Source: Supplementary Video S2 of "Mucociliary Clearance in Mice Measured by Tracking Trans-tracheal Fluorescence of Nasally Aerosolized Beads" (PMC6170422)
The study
The authors let anaesthetised mice (C57Bl/6N) inhale an aerosol of fluorescent beads through the nose, then film the beads through the wall of the exposed but unopened trachea, to measure mucociliary clearance.

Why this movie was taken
It is an example recording after a 5 min aerosol of beads at the standard (1x, 2% solids) concentration in isotonic saline, with no drug. One grey-scale panel, filmed with a CCD camera on a dissecting microscope under 470 nm light with a 520 nm long-pass filter. Bright signal is from yellow-green 200 nm beads; single beads are too small to see, so bead signal comes from groups of beads. Tracheal rings can be faintly visible in such images, and some bright areas can be reflection artifacts; which ones here is not stated. The anaesthetic, whether the mouse was alive (most were euthanised just before filming), frame interval and playback speed are not stated. No clock is printed; scale bar 500 µm.

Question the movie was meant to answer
How do the bead groups in the trachea behave over time after this aerosol?

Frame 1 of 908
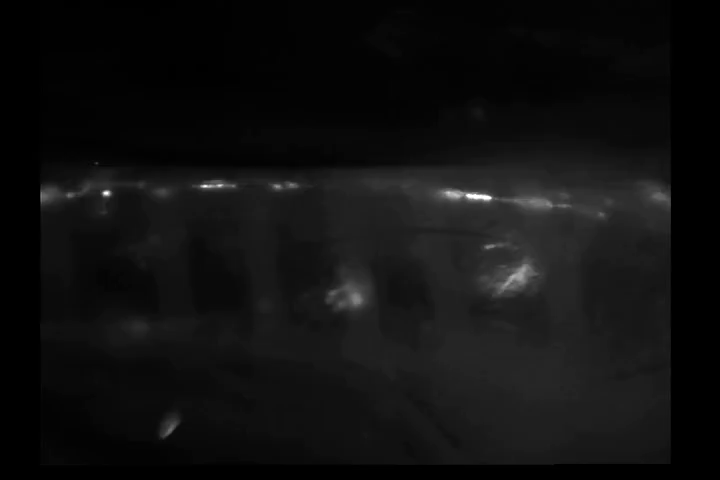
The mouse trachea lies lengthwise across the field, filmed through its intact wall, and its cartilage rings are faintly visible as alternating lighter and darker bands across the tube. On the inner surface, a thin liquid layer covers an epithelium in which, from other work in mice, multiciliated cells alternate with secretory, mostly club, cells. Mucus glands are confined to the upper trachea. The cilia beat in coordinated waves within watery periciliary liquid, and their tips push secreted mucins, with anything trapped in them, toward the larynx to be swallowed. Epithelial ion and water transport keeps that layer hydrated enough to move.

The inhaled 200 nm beads act as passengers: bead groups that travel report transport, whereas groups that stay put suggest anchored mucus or poor ciliary coupling. A single frame cannot show which applies here.

At the start, label is patchy rather than an even coat. Diffuse, streaky patches lie over the mid-wall, the larger with an oblique bright strand, as expected if beads had collected in mucus clumps or strands. The brightest segments follow one edge of the tube, where beads may have gathered, but wet tissue there could also reflect light; movement should help separate the two.

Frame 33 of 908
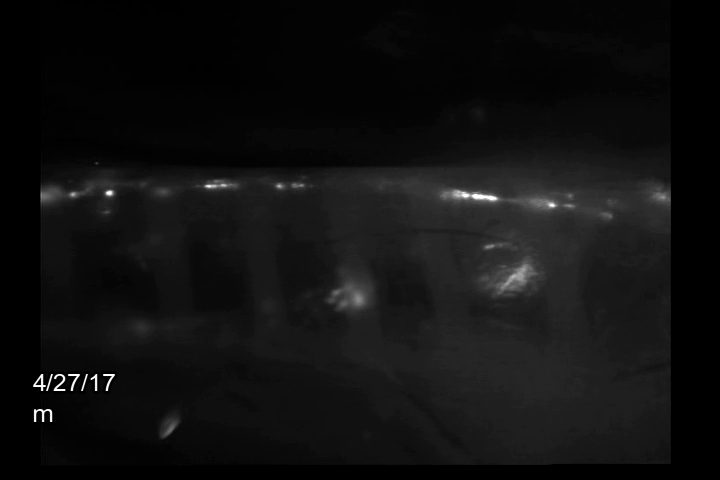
The airway is already carrying label along its wall, although the steps are small. The edge spots, the smudge and the faint trail beside the smaller mid-wall patch advance about 25–40 µm, and the bright spot in that patch about 15 µm, all in one direction along the tube. The cartilage rings and the larger patch stay put. Label that moves past fixed rings is sliding over the epithelium rather than riding on a drifting or stretching wall, so mucus pushed by cilia is the likely carrier, though the cilia themselves cannot be seen.

The larger mid-wall patch keeps its place and its oblique strand. If it is bead label, it probably sits in mucus that is adherent or poorly coupled to the cilia; a surface reflection would look just as fixed. With an unknown frame interval, these small steps say nothing about whether clearance is fast or slow.

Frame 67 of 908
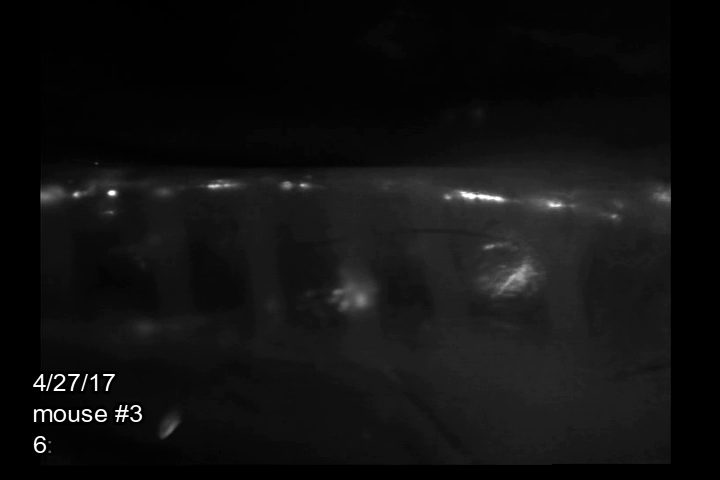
The tracheal lining keeps moving its label in the same direction, toward the end of the tube where the larger patch lies. The bright mid-wall spot and the round edge spots advance about 15–25 µm, the smudge, the mid-wall trail and the long edge segment about 25–30 µm, and the edge label beyond the larger patch about 40–60 µm. The rings and the larger patch hold their places, so the wall is not shifting. The differences probably mean that the cilia move surface mucus faster at some sites than at others.

One diffuse edge spot lying over a ring barely moves, while another edge group resolves into two round spots as it crosses the darker, clearer gap between rings. Beads there are seen more sharply, so this need not be a clump deforming. The fixed larger patch is either anchored label or a surface reflection.

Which end leads to the larynx is not marked, so I cannot call the movement clearance.

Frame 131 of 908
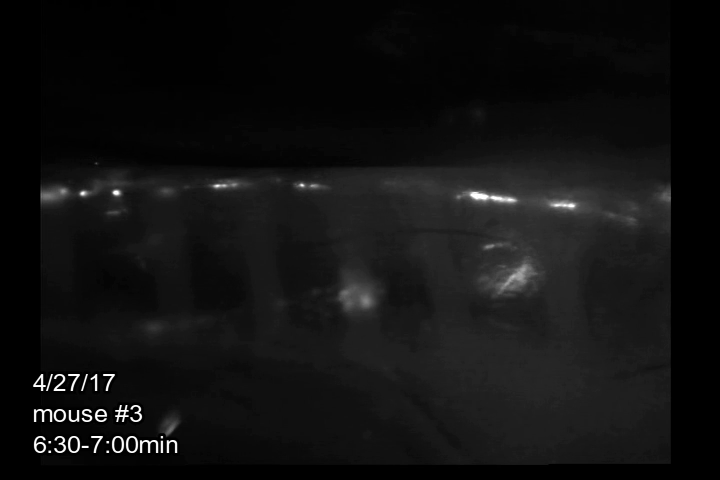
The airway lining carries label steadily along the trachea. The bright mid-wall spot advances about 45 µm, the round edge spot and long edge segment about 55 µm, the smudge about 75 µm, and the mid-wall trail and the far tip of the edge strand over 80 µm, while the rings and the larger patch stay put. Relative motion against fixed rings favours mucus sliding over the epithelium.

The wall changes how sharply this label is seen. The trailing lobes of the smaller patch leave the clear gap and move over a ring, where they blur and merge, so the patch looks more compact. The cartilage probably scatters their light; nothing shows the mucus contracting. The neighbouring edge pair is still two spots, now touching, with a faint tail ahead.

The larger patch's unchanged texture fits reflection or anchored mucus. The completed caption reads 6:30–7:00 min; 908 frames at about 30 frames per second would last that half minute, so playback is probably real-time and these steps are roughly 1–2.5 mm/min. The caption's zero point is not given.

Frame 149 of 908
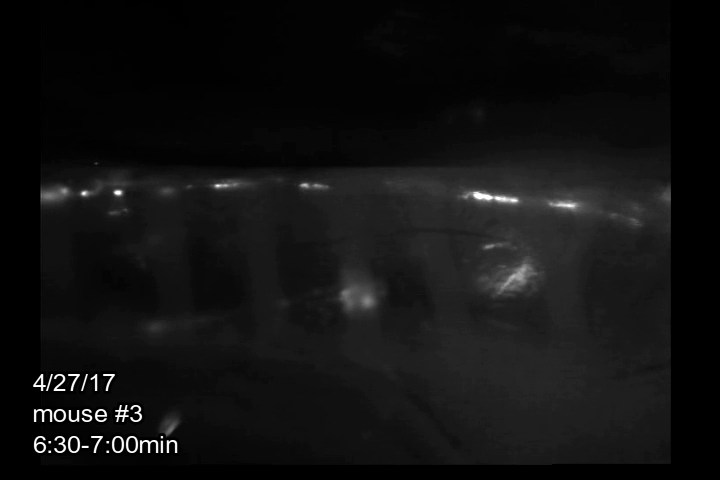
The trachea keeps transporting label in the same direction at about the same pace. Features advance roughly 10–30 µm in this short interval: the bright mid-wall spot about 12 µm, the mid-wall trail and the far strand tip just over 20 µm. The rings and the larger patch stay in place.

The longest edge segment and one shorter streak look a little shorter because their trailing ends move on while their bright leading ends stop at fixed boundaries in the wall. Label crossing those boundaries becomes faint haze rather than halting, as expected if a ring scatters its light, so the shortening does not report mucus being compacted or tethered. The smaller mid-wall patch likewise has its lobes merging over a ring while a faint trail follows.

If the movie runs in real time, this interval lasts about 0.6 s. Small steps are then what working cilia would give, and should not be read as impaired clearance.

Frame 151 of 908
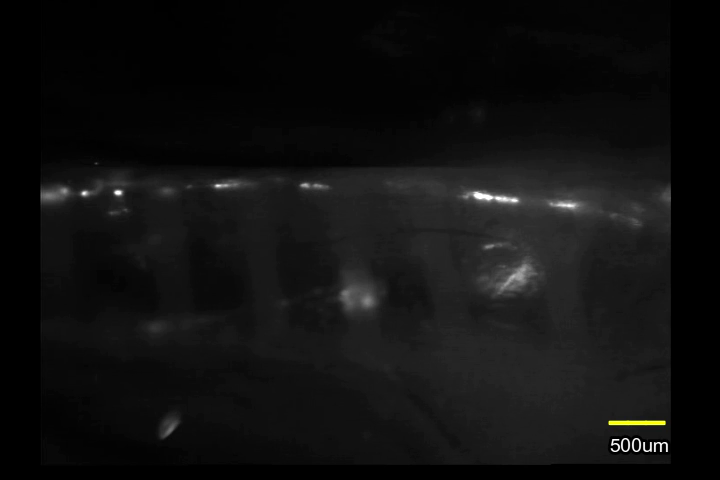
The tracheal lining shows no visible change over these two frames: the edge segments, the smaller mid-wall patch with its faint trail, the diffuse smudge and the larger patch all keep their places against the cartilage rings. Only the caption has gone, replaced by a scale bar.

This stillness says nothing against ciliary transport. If the movie runs at real speed, the interval is about 0.07 s, roughly one beat for airway cilia, which in excised mouse trachea have been measured at about 9 Hz at rest and 17 Hz when stimulated (PMC2654158). Mucus moving at a few millimetres per minute, a plausible rate for the mouse tracheal wall (mean about 3.3 mm/min in PMC8959816), would advance only a few micrometres, which is too little to see here. The steady transport seen earlier therefore neither gains nor loses support, and the larger patch could still be anchored label or reflection.

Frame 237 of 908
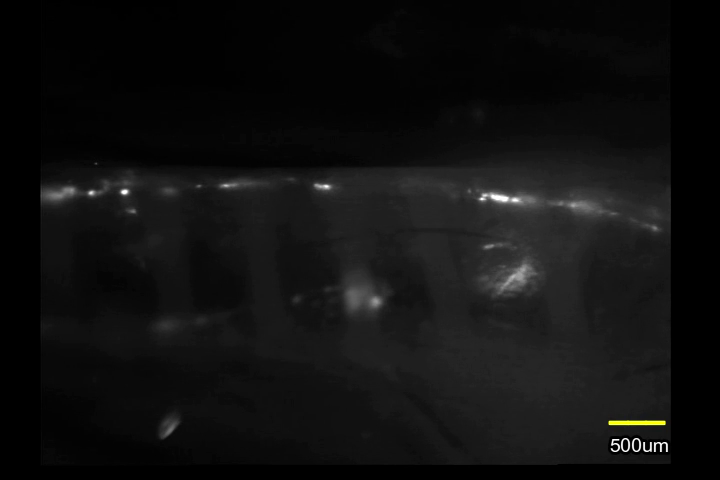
The trachea continues to carry label along its wall, and the longer interval makes the transport plain; mucus driven by cilia remains the best reading. Edge spots, the trail beside the smaller mid-wall patch and the faint tip of the edge strand advance steadily in the earlier direction, while the rings and the larger patch stay fixed. Steps range from about 40–60 µm for the round edge spots to about 125–140 µm for the trail spot and the strand tip, or roughly 1–3 mm/min if playback is real-time. Edge label is slowest near the end where it enters the view and fastest near the end where it leaves.

In the smaller patch, a bright spot moves out over the gap while haze stays over the ring. The haze is probably light from the trailing lobes, which have passed under the cartilage and are scattered by it. One edge streak dims and blurs at a ring for the same likely reason.

The larger patch's unchanged strand would fit reflection or anchored label equally well.

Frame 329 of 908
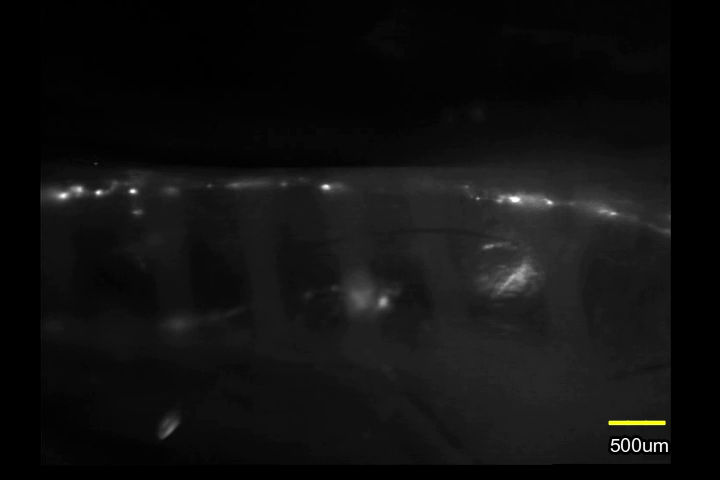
Transport along the airway wall continues steadily in the same direction, without pauses or reversals, as expected from a mucus-like layer pushed by continuously beating cilia; breathing movement would be expected to rock it back and forth. The round edge spots and the bright mid-wall spot each advance about 50–80 µm, while the trailing mid-wall spot and the smudge move nearer 100 µm. The strand tip reaches the edge of view. If playback is real-time, these are again about 1–3 mm/min, so the spread in speed persists, probably reflecting local differences in coupling to cilia or tethering.

Within the edge strand, bright clumps slide through patches of haze that hold their place beside the rings, and a sharper spot emerges at the leading side of each haze. The strand is therefore probably a train of separate bead clumps whose brightness changes as they cross optically different parts of the wall, so brightening need not mean bead accumulation.

The larger patch still does not move, and the laryngeal end remains unidentified.

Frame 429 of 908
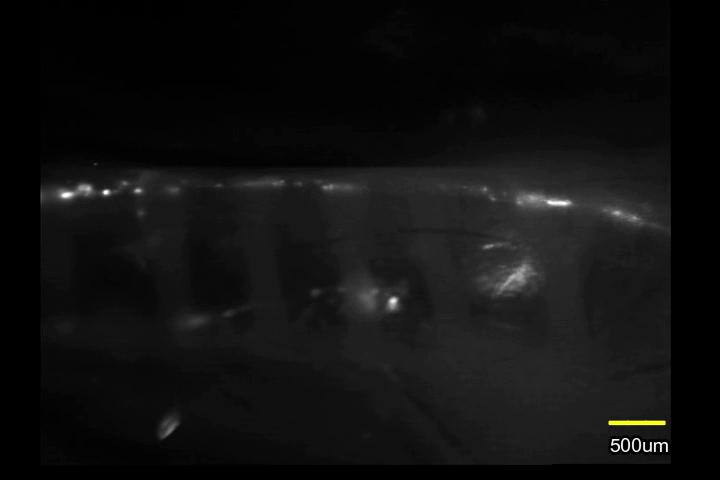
Ciliary transport continues steadily, and the airway moves label faster at some places along its wall than at others. The slowest edge spots, near the end where label enters the view, advance about 30–65 µm and the bright mid-wall spot about 90–100 µm. The smudge advances about 120–145 µm and the edge clump passing the larger patch roughly 150 µm or more, or about 0.6–3 mm/min if playback is real-time. Edge label that has newly come to a site moves at about the speed of label that crossed it earlier, so local ciliary drive probably sets much of the spread, rather than each mucus piece keeping a speed of its own.

The wall's optics explain much of the changing brightness. The edge clump's front emerges as a sharp, lengthening streak from a boundary that stays fixed, while a bright point farther back holds its place and fades. Conversely, a round edge spot blurs as it reaches a ring. Cartilage scattering light from beads behind it is now more likely than clump dispersal.

Label moving steadily past the motionless larger patch argues against a regional ciliary failure there, leaving reflection or locally anchored label.

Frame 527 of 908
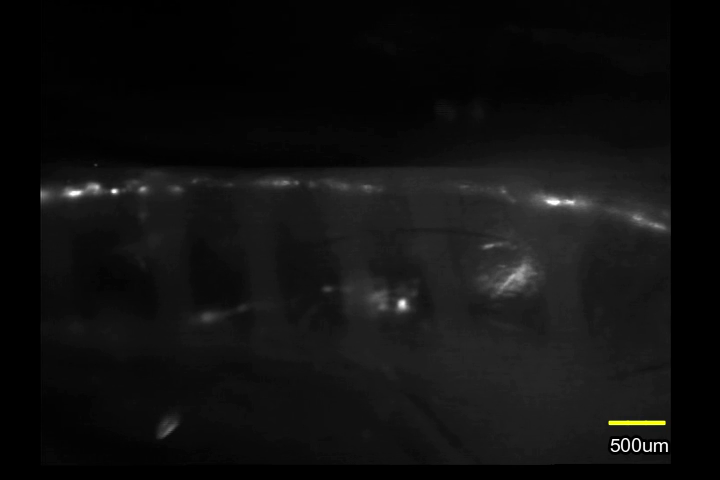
The airway keeps carrying label in the same direction without a visible pause or reversal, so ciliary drive on the surface mucus appears sustained. Two edge spots advance about 40–70 µm, the bright mid-wall spot nearly 80 µm, the smudge about 110–145 µm, and the leading edge streak nearly 200 µm. With real-time playback, that is about 0.7–3.5 mm/min, again rising along the edge toward the end where label leaves the view.

The haze behind the bright mid-wall spot fades over a ring while several small spots sharpen just beyond it, following the bright spot. These are probably the lobes that trailed the bright spot at the start and have now crossed behind the cartilage. The cluster may be one loosely connected mucus piece, because its spots advance together.

The edge clump beside the larger patch loses its trailing haze and gains a halo ahead, while its brightest part stays nearly fixed. This probably marks a clearer gap in the wall that label passes through, rather than arrested mucus. The larger patch still does not move.

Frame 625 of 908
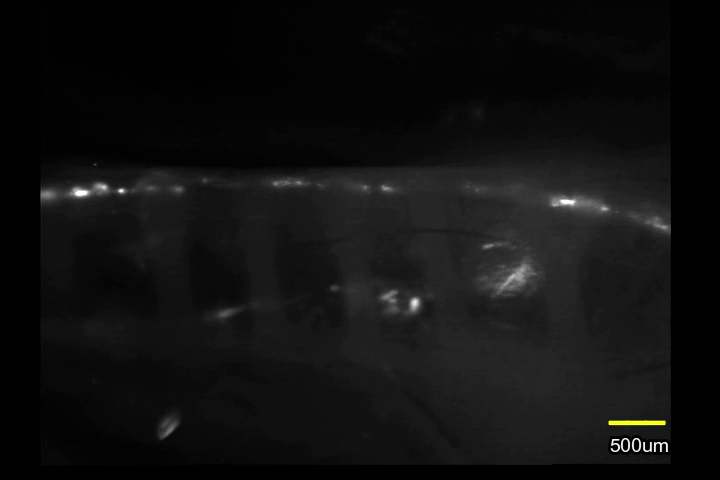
Ciliary drive still appears sustained: all the trackable label advances the same way with no visible pause, while the rings and the larger patch hold their places. Two round edge spots move about 65–70 µm, the bright mid-wall spot about 110 µm and the smudge roughly 150 µm, or about 1–3 mm/min if playback is real-time.

The mid-wall cluster now looks more like one loosely connected mucus piece. Its trailing spots leave the ring and sharpen into a bent row, keeping nearly the same spacing from the bright spot. The small spot behind advances only about 65 µm, so it is probably a separate, slower piece. The bright spot elongates across the airway, either because the clump turns or deforms, or because the approaching ring alters its image.

The trailing end of the bright edge clump advances about 80 µm and a spot extends ahead of it. This supports label passing through an optically clear gap, rather than being held there.

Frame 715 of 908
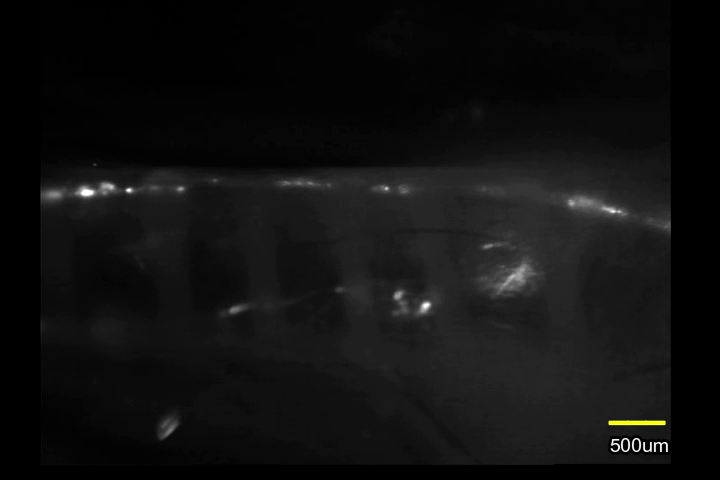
The tracheal lining keeps propelling label in the same direction, again without a visible pause or reversal, so ciliary drive has lasted through the recording so far. Slow edge spots advance about 30–65 µm, the bright mid-wall spot and the smudge about 90–110 µm, and the faster edge groups about 120–175 µm, or roughly 0.6–3.5 mm/min if playback is real-time. An edge pair that moved at little more than 1 mm/min while behind a ring now crosses the next gap at above 3 mm/min, so the same label changes speed with its place along the airway, although the ring's optics may distort part of this.

The mid-wall cluster stays together while changing form: its bright spot tilts and sharpens, and the trailing row becomes more upright. A soft mucus piece pulled unevenly by cilia would probably do this, though the nearby ring may also alter its image. The smudge gains a sharp head. The smaller spot that has travelled ahead of it keeps its distance while passing behind a ring, and a faint line now shows in the gap beyond, probably the front of the same bead-laden strand.

The edge clump near the larger patch moves on about 100 µm or more and dims while its leading spot brightens, so brightness again follows position in the wall. The larger patch remains fixed.

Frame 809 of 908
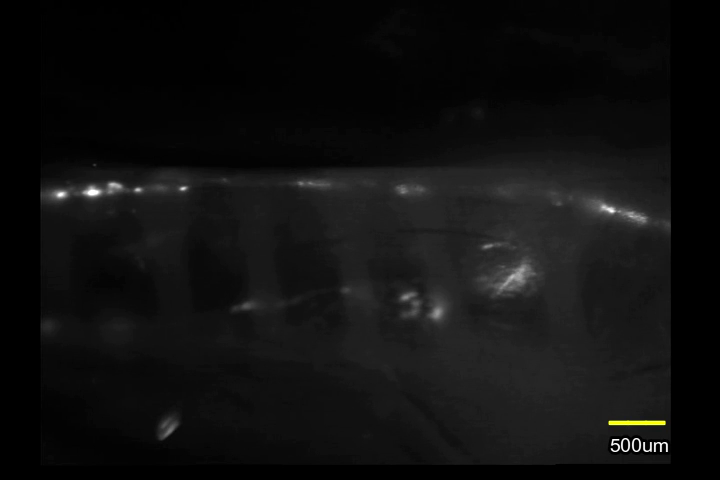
Ciliary transport persists without a visible pause or reversal. The smudge advances about 95–120 µm, much as over the previous interval, although its front blurs as it reaches a ring. The line ahead of it is clearer because it has come out from behind that ring into the gap, and its near end stays roughly 300 µm in front of the smudge, so the two probably belong to one travelling mucus strand. The spot near the next ring advances only about 55 µm and blurs there.

Elsewhere the spread of speeds remains. Slow edge spots move about 50–80 µm, the bright mid-wall spot about 100 µm, and the faster edge groups roughly 130–180 µm, or about 1–3.5 mm/min if playback is real-time. The mid-wall cluster keeps its spacing while its trailing row bends into a hook, consistent with soft mucus deforming. Its front blurs against the next ring, as expected from scattering.

New label is arriving. A round, diffuse spot enters along the smudge's earlier path, with a fainter one already ahead of it, and small spots appear behind the far edge clump. The airway is therefore feeding more mucus along the same mid-wall route. The larger patch remains fixed.

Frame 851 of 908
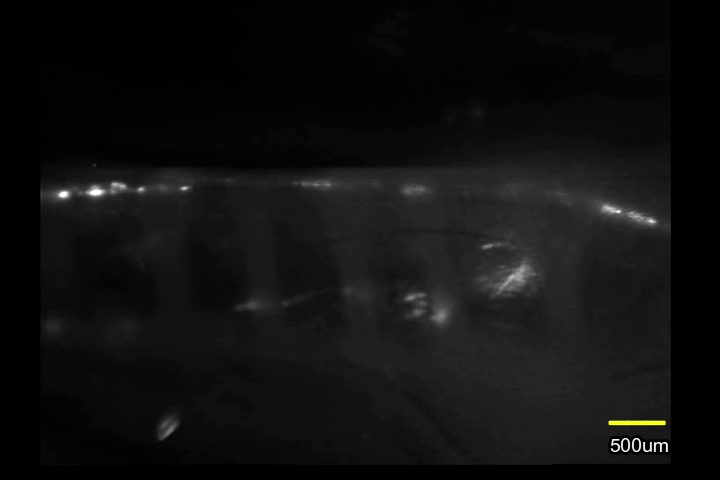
The airway's ciliary transport continues at about the same pace, again with no visible pause or reversal. The slow edge spots advance roughly 25 µm, the mid-wall cluster about 35–45 µm, and the far edge label nearly 80 µm. If playback is real-time, that is about 1–3.5 mm/min.

The smudge moves about 40–60 µm, close to 2 mm/min, so it has not been held back. The near end of the line ahead advances about 50 µm with it and is now a distinct bright point beyond the ring, which supports a single travelling strand. The spot at the next ring moves only about 15 µm and is blurred; label is probably slipping behind the cartilage there, though local slowing is possible. The new diffuse spot on the smudge's earlier path advances about 50 µm.

The mid-wall cluster advances together. Its hooked trailing row separates into short, stacked streaks, probably as soft mucus deforms in the clear gap, while its leading spot broadens and dims at the ring, as expected from cartilage scattering. The larger patch keeps its texture and place, which fits reflection or anchored label.

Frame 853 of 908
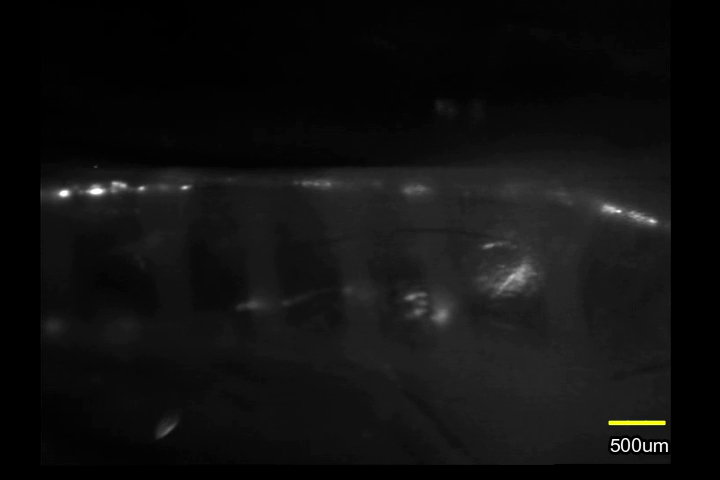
The trachea shows no resolvable new transport over these two frames. The edge groups, the mid-wall cluster and the smudge keep nearly the same places against the rings. At real-time playback, mucus at the speeds seen so far would move only a few micrometres, so this stillness does not mean the cilia paused.

The tissue instead gives a very small jolt. An isolated spot outside the trachea, beyond the mid-wall label, abruptly changes from a double to a narrower, dimmer form, and faint spots off the opposite edge change shape at the same moment. This is too fast for mucus carried at these speeds. These are probably glints from wet tissue that has shifted slightly, perhaps in a brief muscle twitch. The edge label, the cluster and the larger patch shift by only a few micrometres, across the airway rather than along it.

The larger patch does not flicker like the glints; it moves about as little as the travelling cluster does. Reflection remains possible there, but anchored label should not be dismissed.

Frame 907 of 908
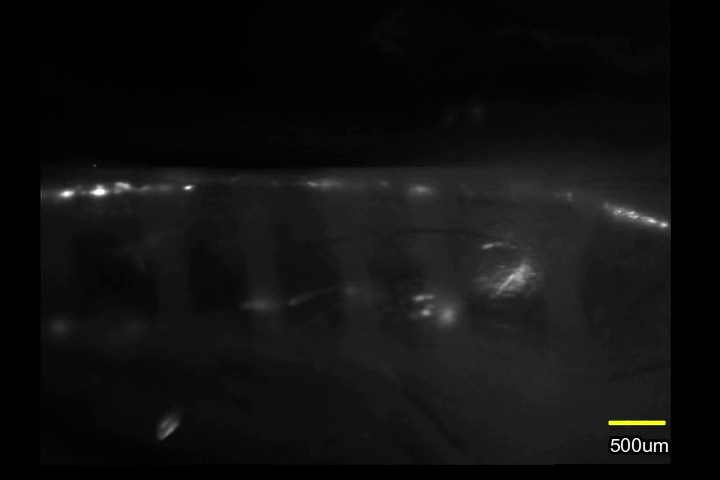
The trachea's cilia, which remain the best explanation for the movement, are still carrying label in the same direction as the recording ends, with no visible pause or reversal. Slow edge spots advance about 30 µm, the mid-wall cluster about 50–75 µm, and the faster edge streak and far clump roughly 100 µm. If playback is real-time, that is about 1–3.5 mm/min, with the fastest edge label still near the end where it leaves the view. Local drive along the wall therefore appears stable to the end.

The line ahead of the smudge moves along the wall with it, both advancing about 50–80 µm, while the blurred spot at the next ring barely shifts. The line and smudge have kept nearly the same separation as they passed a ring, so one travelling mucus strand fits best. Two diffuse bead groups follow on the smudge's earlier path at a similar pace, about 50–70 µm, so this mid-wall route keeps receiving label.

The mid-wall cluster travels as one piece, its stacked streaks changing form while its leading spot stays diffuse over the ring. The larger patch never moves, so it reports no transport, whether reflection or anchored label. The trachea shows sustained one-way transport, but without a marked larynx it cannot be confirmed as clearance.

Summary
In the trachea, multiciliated cells push surface mucus over a watery periciliary layer, and trapped beads report its movement. The rate depends on beating, hydration and coupling between mucus and cilia. At the start (frame 1) label was patchy, concentrated along one edge with smaller mid-wall groups. It was already moving past fixed cartilage rings in the first second of playback and continued one way to frame 907 without a visible pause or reversal.

The 6:30–7:00 min caption, its zero point unstated, matches 908 frames at about 30 per second, and two companion recordings match their captions in the same way, so playback is probably real-time. The smudge then travelled about 1.1 mm in 30 s (roughly 2 mm/min). Edge label moved at about 1–1.5 mm/min where it entered the view and 3–3.7 mm/min where it left. The mid-wall cluster was present from the start, blurred while its trailing lobes passed behind a ring, sharpened again beyond it by frame 527, and travelled together while changing shape. Much brightening and fading followed position relative to the rings, probably through light scattering. The larger patch never moved.

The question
Distinct bead groups move steadily and in one direction along the trachea, at different speeds, some deforming and some staying together. Comparing frames 1, 149, 429, 715 and 907 shows this best; frames 149–151 and 851–853 are too close together to test movement. The movie answers clearly that groups travel, but only partly how well the airway clears. The laryngeal end is unmarked, although in similar preparations bead rafts flowed toward the head at a mean of about 3.3 mm/min (PMC8959816). Cilia are inferred rather than seen. The larger patch could be reflection or anchored label, so it should not be counted as failed transport; stationary plaques are also common in normal mouse trachea (PMC8959816). No steady breathing movement appears, only brief tissue jolts (for example frames 527 and 853), so breathing is unlikely to drive the transport. One recording without drug cannot show how typical this is.

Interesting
Edge speed depends on place. Successive label moves at similar speed through most gaps between rings, slow near one end and fast near the other, and one edge pair sped up from little more than 1 mm/min behind a ring to over 3 mm/min in the next gap (frames 329–809). Local ciliary density, beating or coupling could set this; only about 40% of mouse tracheal cells are ciliated (PMC8959816). I am confident of the overall gradient, less of its cause, since edge curvature and ring optics alter some motion. Imaging cilia and mucus together in opened trachea would test it.

Mid-wall paths are slightly oblique: the smudge drifts toward the bright edge while the cluster drifts away from it, and two later bead groups follow the smudge's original path at about its speed (faint by frame 429, brighter from about frame 750). This could reflect local beat direction and preferred lanes. Confidence is moderate for both obliqueness and lanes. Longer recordings, then mapping of ciliary basal-body orientation in the same trachea, could test both.

The cluster deforms while staying together, and a spot with a faint line travels about 0.3 mm ahead of the smudge throughout, even past a ring. Soft mucus clumps and strands could explain this; confidence is moderate for both. Labelling Muc5b and Muc5ac, or gently disrupting mucin bonds, would show whether mucin connects the beads.

